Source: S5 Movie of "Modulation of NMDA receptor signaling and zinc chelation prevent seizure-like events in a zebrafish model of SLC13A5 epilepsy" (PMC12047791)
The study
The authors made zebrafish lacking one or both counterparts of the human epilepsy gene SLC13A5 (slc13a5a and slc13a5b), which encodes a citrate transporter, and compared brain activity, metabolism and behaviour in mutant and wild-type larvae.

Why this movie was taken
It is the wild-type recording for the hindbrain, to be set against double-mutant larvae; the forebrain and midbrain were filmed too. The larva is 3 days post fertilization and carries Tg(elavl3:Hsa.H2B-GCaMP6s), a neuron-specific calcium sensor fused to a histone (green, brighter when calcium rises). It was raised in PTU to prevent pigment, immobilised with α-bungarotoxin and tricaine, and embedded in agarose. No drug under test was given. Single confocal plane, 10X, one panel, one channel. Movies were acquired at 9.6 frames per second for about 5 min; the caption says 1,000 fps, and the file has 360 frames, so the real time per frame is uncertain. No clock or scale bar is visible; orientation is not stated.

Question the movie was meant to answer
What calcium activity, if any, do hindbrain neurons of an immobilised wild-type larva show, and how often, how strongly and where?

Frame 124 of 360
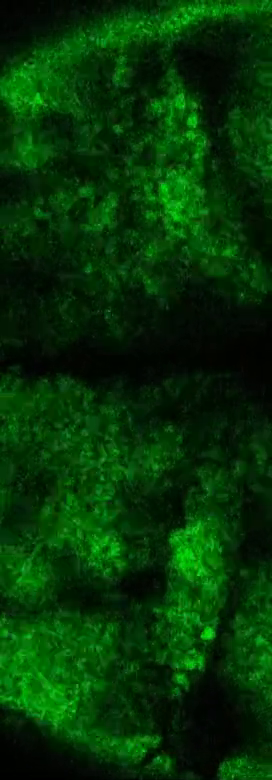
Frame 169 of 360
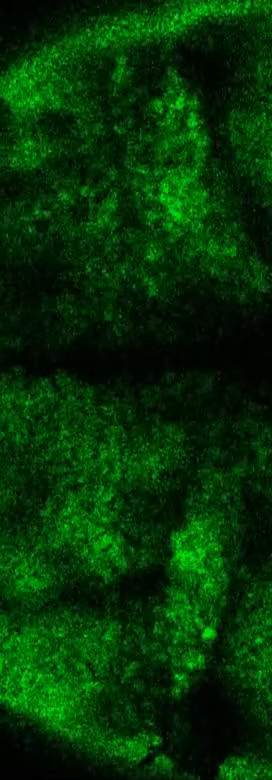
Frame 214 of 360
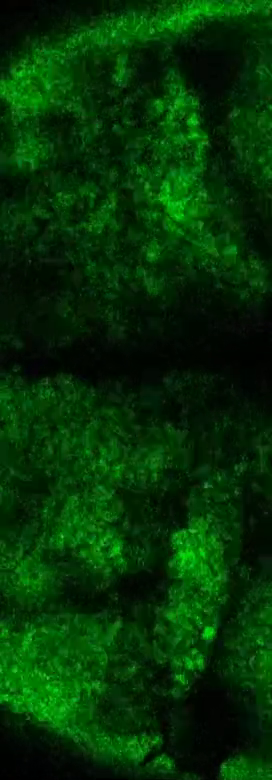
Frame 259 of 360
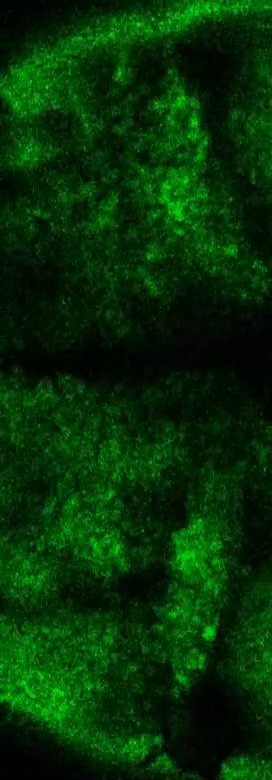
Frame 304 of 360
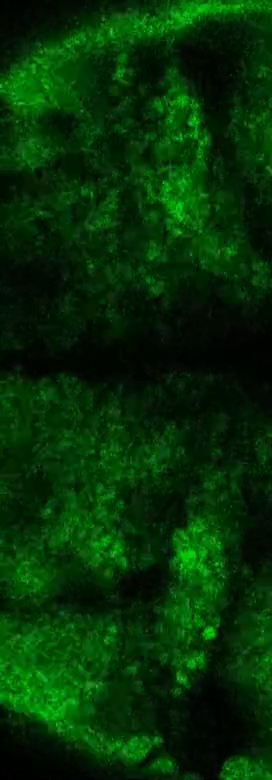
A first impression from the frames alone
All three rises of the marginal spot fall close to a rise elsewhere, once across the midline. The notes treat the events as independent, but their recorded peaks line up. The marginal spot peaks near 151, 220 and 243. A cell in the same half peaks near 149, two lateral cells in the other half at 216 and 221, and the spot cut off by the field border at 241. If the roughly ten other recorded peaks were scattered at random, windows of about 4 frames either side would cover about a fifth of the movie, so three matches out of three would occur by chance in about 1% of cases. This is a rough, post hoc estimate. A shared weak drive, such as a sensory or brainstem input reaching both sides and peripheral cells, would make the activity less independent than 'scattered single cells' implies. A tiny whole-head movement that changes focus at several sites is the main rival.

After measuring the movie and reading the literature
Edge spot brightens near other cells, probably by chance
In one film of one normal zebrafish larva, a large spot at the edge of the head lit up strongly three times, each time peaking within a few seconds of some other cell, but the partner changed every time and the match is too weak to show that anything drives them together.

What the claim most needs, a second wild-type hindbrain film and a stimulus or motor record, does not exist here, and several available tests went against it. By onset only 2 of 3 rises match (p=0.11). Local jitter of the spot's three strong rises gives p=0.07-0.08. Adding its weak fourth rise near frame 94 gives 3 of 4, jitter p=0.16. Clustering above chance appears in 0 of 5 other films, three of them with few events.

What is seen is sound. In this one larva a broad spot at the outer edge of the upper half brightens strongly three times, peaking near 151, 219 and 242, and 3 of 3 peaks lie within four frames of a strong local rise elsewhere: a cell in the same half, two lateral cells across the midline, and a spot at the field border. I found three weaker partners; one, at 154, lies in the other half. The rises are not movement: local image shift at the events is at most 0.025 px and steady nuclei do not follow the spot.

Shared drive does not follow. Six of seven partner sites respond at one rise of the spot only, the seventh being borderline at a second. Order varies: one cell starts with the spot, the lateral pair with it or four frames after, the border spot nine frames before. The spot is not accompanied by a widespread rise. The first reader's 1% is the favourable end of a post hoc range: 0.006-0.04 when strong events may fall anywhere, 0.115 within the busy stretch, 0.4-0.5 when the weakest, probably noisy, detections are admitted.

One result points the other way. Across all 14 strong events, 10 pairs lie within four frames where 2.4 are expected; p is 0.001 uniform, 0.01 with jitter, 0.03 within the busy stretch. Most of the excess involves the spot: without it jitter gives 0.14. A weak common influence in this fish is therefore possible.

The spot is about twice the diameter of three active nuclei and juts beyond the tissue edge. Skin or peripheral sensory cell is inference; its identity and any mechanism are untested.

The paper reports event frequency, amplitude and single traces, with no timing between cells in the passages and figures opened. Sparse single-nucleus transients in this same line are known, as are small wild-type coactivations. Best reading: real sparse transients overlapping in time, probably by chance.

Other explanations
1. Weak shared drive or state reaching both halves and a peripheral cell, about 20%. For: all-event jitter p~0.01; the clusters at 149-154 and 216-221 span both halves; a broad dim edge spot J (744,18) starts with neuron C2 (onsets 262 and 261). Against: different partners, inconsistent order, M jitter p=0.07-0.08, no repeat. Cause untested: no stimulus, movement or motor record.
2. Local co-activity of near neighbours, about 10%. For: A-B and F-G, about 60 px apart, peak 2-5 frames apart. Against: cannot explain M, which is hundreds of pixels from A and B; 11 events without M are not significantly clustered.
3. Whole-head motion or focus change, under 3%. Against: no displacement at events, steady nuclei flat, isolated cells only.
4. Video compression, under 3%. Against: events last many encoder cycles of 4 frames; reset at 181 masked.
Identity of M is untested: diameter 19-20 px against 8-11 px for three active nuclei, wedge-shaped, jutting beyond the tissue edge. Skin cell or large peripheral sensory cell is inference; if skin, neuronal drive is less natural.

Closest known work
Nearest: PMC5754045 (opened), same Tg(elavl3:Hsa.H2B-GCaMP6s) in migrating embryonic hindbrain neurons; single, mixed and regular transients per nucleus. Same: sparse single-nucleus transients. Differs: the passages read show no coincidence test and no peripheral cell.
PMC8184515 (opened): brief small coactivations ubiquitous in wild-type larvae, coactive neurons tested against surrogates. Differs: optic tectum, 5-7 dpf.
PMC4841782 (opened): structured spontaneous hindbrain activity (ARTR) tied to turning in paralysed larvae. Differs: large populations, motor readout.
PMC8996001 (opened): tricaine lowers the number of detected hindbrain neurons and nearly abolishes oculomotor activity; relevant because this larva had tricaine.
PMC9522796 (abstract only): neonatal mouse trigeminal ganglion; few correlated cells, mostly neighbours.
Left as new: only an unreplicated temporal overlap between an unidentified edge cell and changing hindbrain cells in one larva.

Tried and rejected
Motion and focus: rejected. Compression reset, black corner and drifting edges: masked or excluded. Widespread co-rise with M: not found. Onset timing: drops to 2 of 3; half-rise at +/-4 frames keeps 3 of 3 (p=0.014-0.13) because weak site L (half-rise 236) replaces E. Threshold sweep: significance depends on which weak events are admitted. Local jitter and active-window nulls. Same-half and other-half partners separately: 2 of 3 each, jitter 0.18 and 0.13. Late events of cell N (331, 348, 360), unmatched by M, added back: still 3 of 3, jitter 0.077. Five other films. Searches for zebrafish skin or trigeminal calcium events: no direct match. Correction after review: my earlier statement that no event passed dF/F 2 was wrong (cell N). First import failed.

